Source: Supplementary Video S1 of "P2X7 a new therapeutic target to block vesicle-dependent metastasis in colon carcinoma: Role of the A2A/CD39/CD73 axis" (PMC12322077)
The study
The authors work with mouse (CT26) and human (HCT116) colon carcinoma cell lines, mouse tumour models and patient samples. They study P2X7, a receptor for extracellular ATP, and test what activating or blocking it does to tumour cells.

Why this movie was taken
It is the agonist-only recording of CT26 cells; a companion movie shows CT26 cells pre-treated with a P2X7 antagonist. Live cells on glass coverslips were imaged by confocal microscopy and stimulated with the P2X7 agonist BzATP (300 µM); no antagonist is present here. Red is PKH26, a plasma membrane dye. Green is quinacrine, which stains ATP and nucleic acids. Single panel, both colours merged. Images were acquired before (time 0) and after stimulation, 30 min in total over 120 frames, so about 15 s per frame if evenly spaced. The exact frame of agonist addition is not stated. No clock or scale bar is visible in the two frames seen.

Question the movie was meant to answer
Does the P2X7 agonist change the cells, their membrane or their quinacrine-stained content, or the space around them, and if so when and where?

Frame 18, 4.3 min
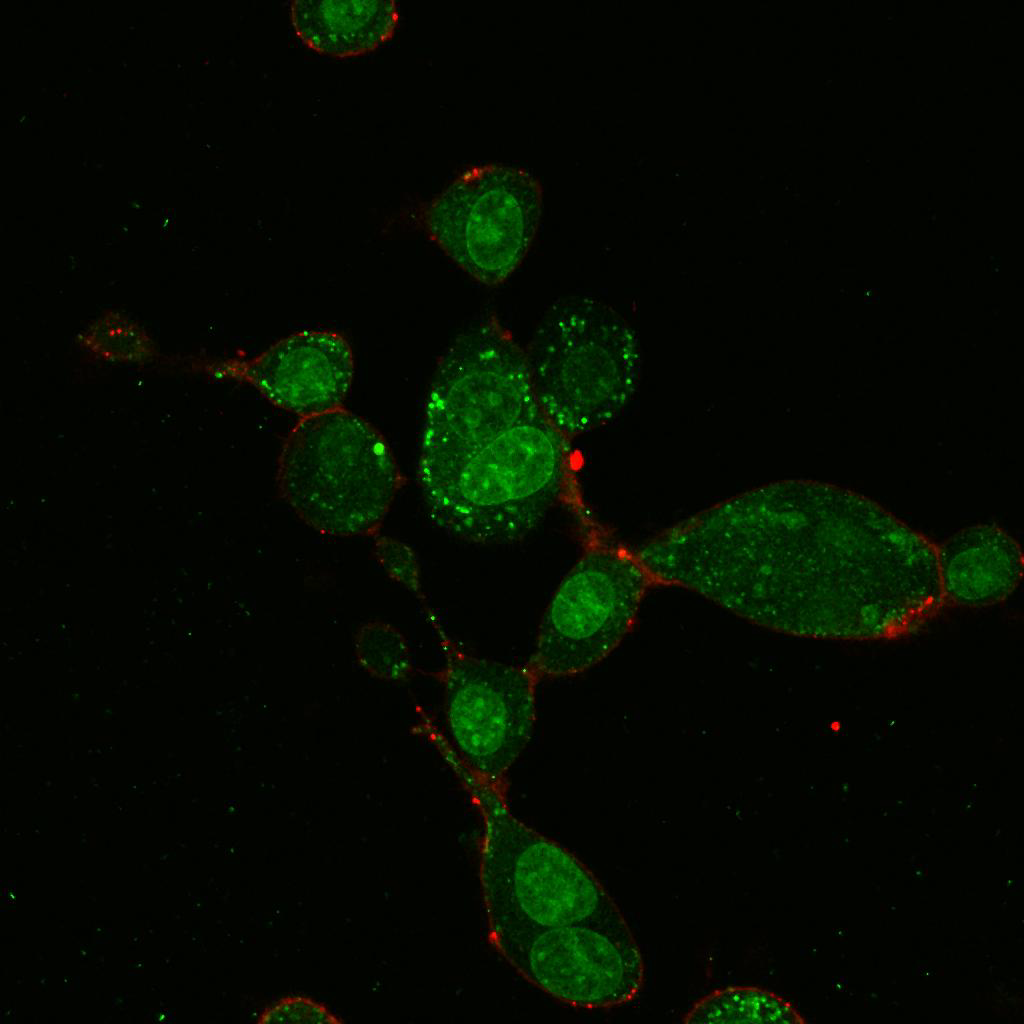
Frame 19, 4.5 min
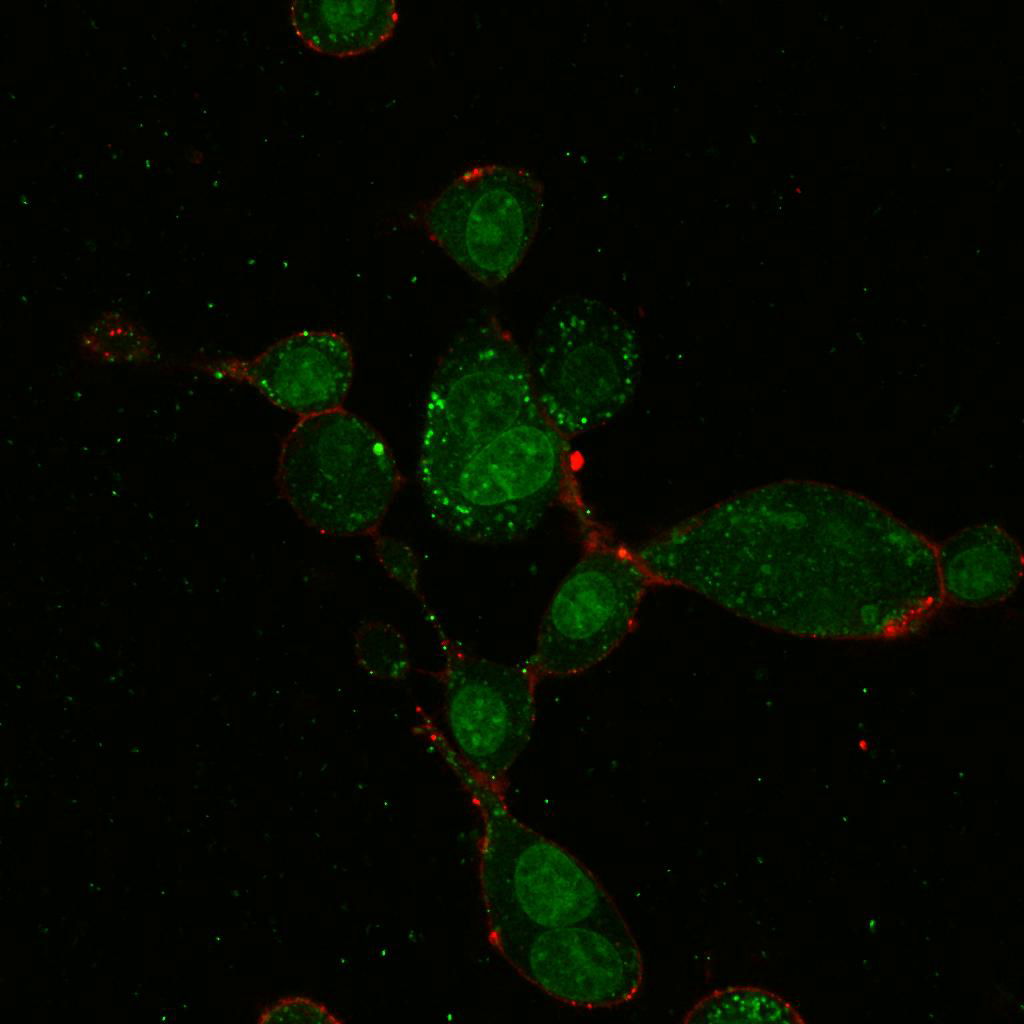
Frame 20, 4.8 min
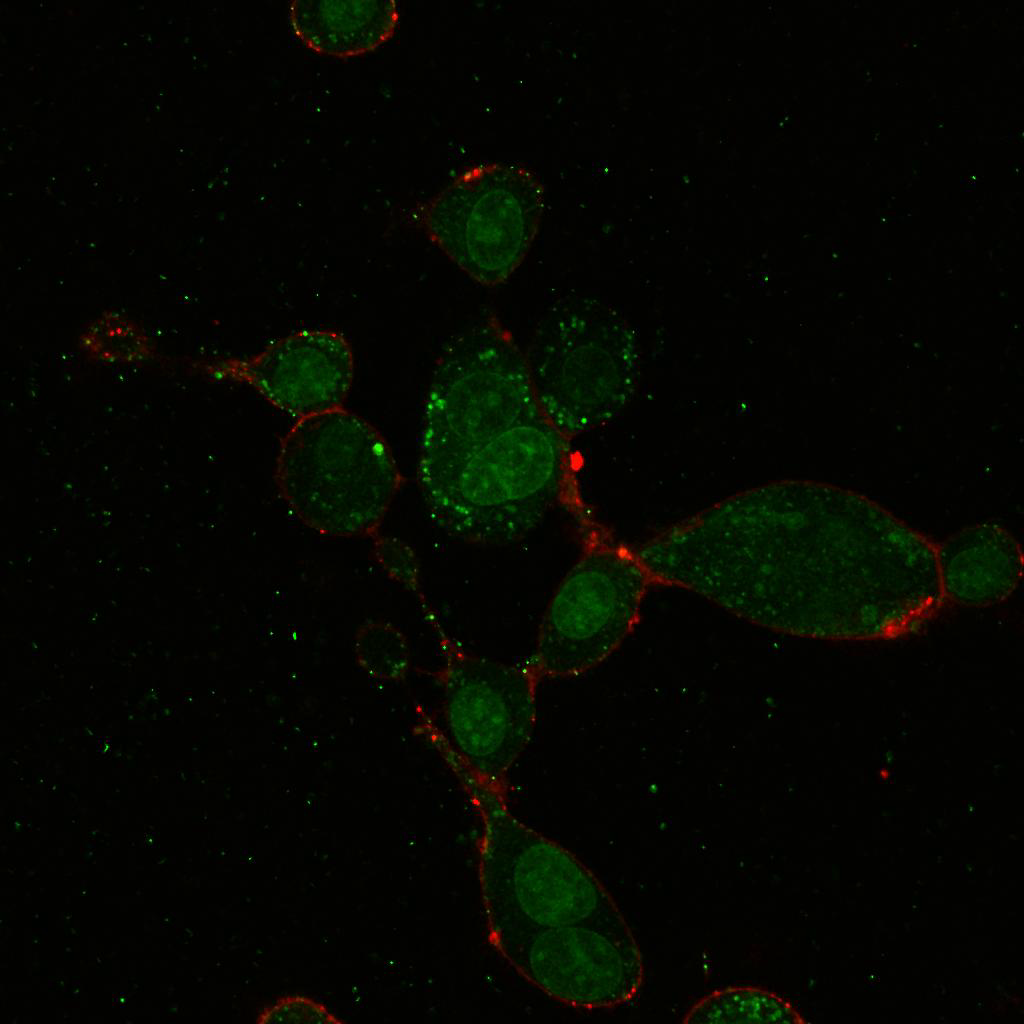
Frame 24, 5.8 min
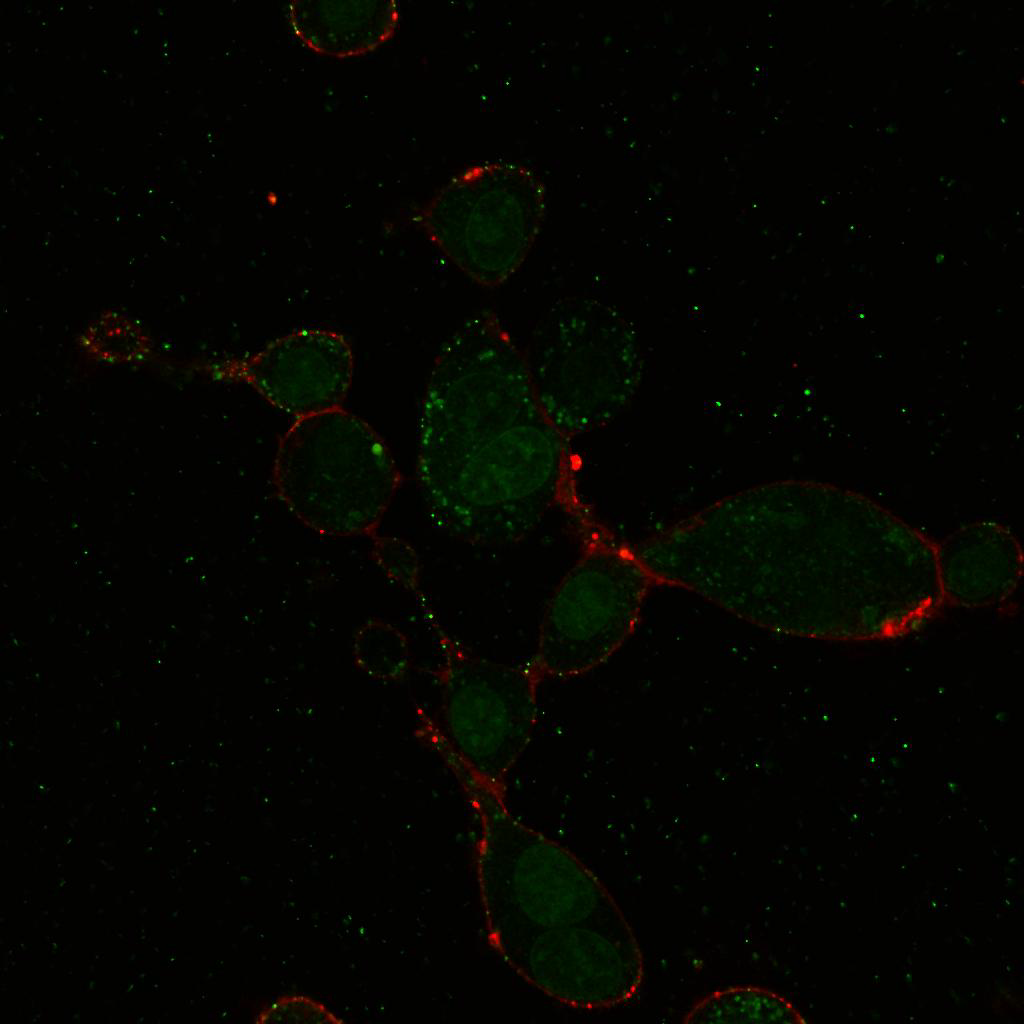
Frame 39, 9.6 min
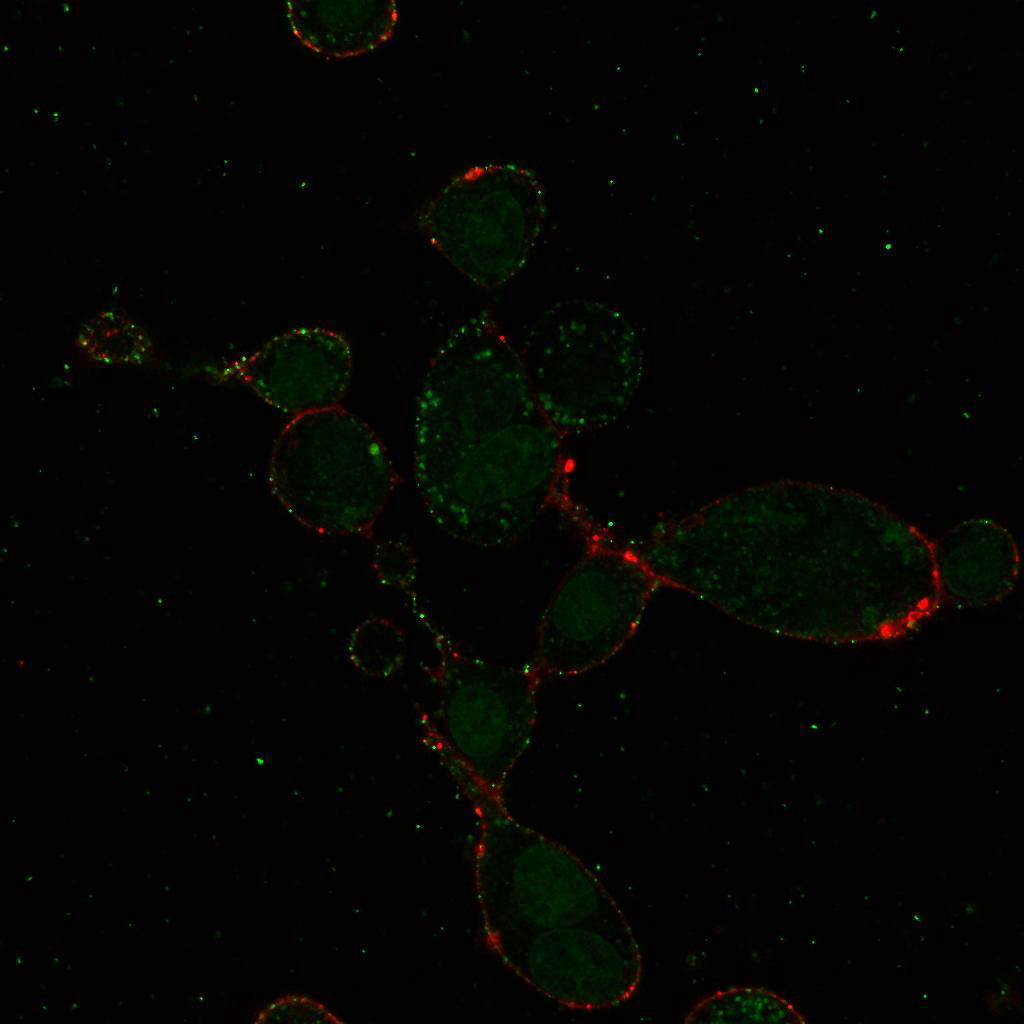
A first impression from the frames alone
All cells lose diffuse quinacrine together, hold a low plateau, then regain it without losing integrity. Seen: nuclear and cytoplasmic stain begins to fall at 4.0-4.3 min, reaches about a quarter by about 6 min, stays low until about 12 min, and climbs steeply at 13.4-15 min, beyond its first level in several cells. Established: quinacrine is a cationic weak base, and bleaching would not reverse like this. Inference: a change in free dye outside, or a reversible change in membrane potential, pH or dye binding, moved the dye. My earlier notes record equally fast dimming in the antagonist companion, which weakens a receptor cause for the loss but leaves the recovery open. The background does not predict a full, reversible cycle, and it warns against reading quinacrine loss as ATP release.

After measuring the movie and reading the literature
Cell dye fades and returns with drifting particles
In one movie all ten measured cell regions lose about three quarters of a green dye within two minutes and take it back some nine minutes later, while bright specks sweep into the fluid and later vanish; what links the two is untested, but the dye loss should not be read as released ATP.

What causes the cycle is untested: no vehicle, cell-free, knockout, voltage or pH control exists among the movies. What is seen is clear. In one CT26 movie, 10 of 10 measured regions lose quinacrine together from frame 18 (time constant about 31 s), sit at 23-36% of their earlier level for about eight minutes and refill around frames 55-62; nine exceed their earlier level by frames 66-70. Bleaching would not reverse, texture held during the loss, and gain cannot make internal puncta brighten while edge spots fade in the same channel.

The first reader missed the partner event. Green specks appear at frame 18, peak at 816 by frame 23 and are gone by about frame 65; their summed signal mirrors cell green (r = -0.92). They come in from the left and bottom of the field and from frame 18 lie no nearer cells than random points. As cells refill, 72 of 121 specks held at cell edges lose over half their signal, against 6 of 136 internal puncta. That favours specks carried in by the fluid that later lose their dye.

Whether specks take dye from cells is inferred, and several results oppose it. The match occurs in one of three movies. HCT116 cells meet over 1,000 specks with only about an 8% dip. With antagonist, specks multiply after half the dye has gone. Edge specks fill mostly after the loss, and recovery starts slightly before they fade. A simple sink model fits moderately, and vacuolar quinacrine resisted washout elsewhere. Voltage, pH, quenching or an unreported fluid exchange remain open.

P2X7 is not a good cause of the loss: antagonist-treated cells fall further, 62 to 5, about half as fast, with recovery only to about 28. The first reader's 'equally fast' is inexact. With one movie per condition, the prompt recovery could still depend on the receptor.

'Without losing integrity' is unproven: cells shrink and nuclear texture drifts.

The paper does not mention the cycle in the passages read; Fig. 1 shows 0 and 5 min, with dimming visible under antagonist. The group's melanoma paper is nearest. New here are the reversible cycle and the directional arrival of specks. This is mainly a caution about the imaging assay; the particle counts and blots are separate evidence, not tested here. A cell-free mix of BzATP, quinacrine and medium, then fixed or knockout cells, would decide.

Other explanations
Receptor-independent change of membrane potential, pH, quenching or dye binding, about 0.25. For: weak-base dye; nuclei and most puncta fall together and return; recovery slightly leads spot fading. Against: does not alone explain the spots. No readout of voltage or pH.
P2X7-driven cycle, about 0.15. For: agonist raises calcium and ethidium entry in CT26; only the antagonist-free movie shows prompt recovery. Against: antagonist-treated cells lose more (62 to 5 against 62 to 17), though more slowly (tau 63 against 31 s). One movie each; block not verified in that dish.
Fluid exchange or re-addition near frame 54, about 0.15. For: field-wide recovery with spot removal. Against: none in Methods; refilling takes about 8 frames.
ATP or vesicle release as cause of the loss, about 0.05. For: spots appear at loss. Against: directional arrival not centred on cells, nuclei fade, reversal, deeper loss with antagonist.
Laser, gain, focus or bleaching, about 0.05. Against: opposite changes in one channel, steady red, preserved texture during loss, reversal. For: late texture drift.

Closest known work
Nearest: PMC8599616 (opened, passages): same group, melanoma cells, PKH26, quinacrine and BzATP; quinacrine-positive particles read as vesicles. Passages report no loss and recovery in cells; its movies were not seen. Left as new: the reversible cell-dye cycle, and spots arriving from one side of the field.
PMC3444318 (opened, passages): quinacrine puncta dim, read as ATP release; no whole-field recovery in passages read.
PMC4614855 (opened, passages): proton-pump-dependent uptake; bafilomycin releases the dye, washout does not; no agonist or particles.
PMC12087298 (opened, passages): PKH26 forms vesicle-like particles; a different dye, as these spots are mainly green.
PMC4750035, PMC3468545 (not opened): quinacrine-stained ATP stores in cochlear cells.

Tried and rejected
Gain, focus and bleaching rejected. Saturated inclusion dropped as reference. Linear sink model: moderate fit only. Misplaced nucleus boxes in a check not used; its fixed-spot test, which mixed in internal vesicles, was replaced by the controlled test in a check. First three-movie script returned nothing, redone in checks. HCT116: green falls 96 to 62 in one frame (15 to 16) with red up 48 to 72, setting-like or addition disturbance; at frames 49-53 red dims as well. Ten literature searches found no matching report.

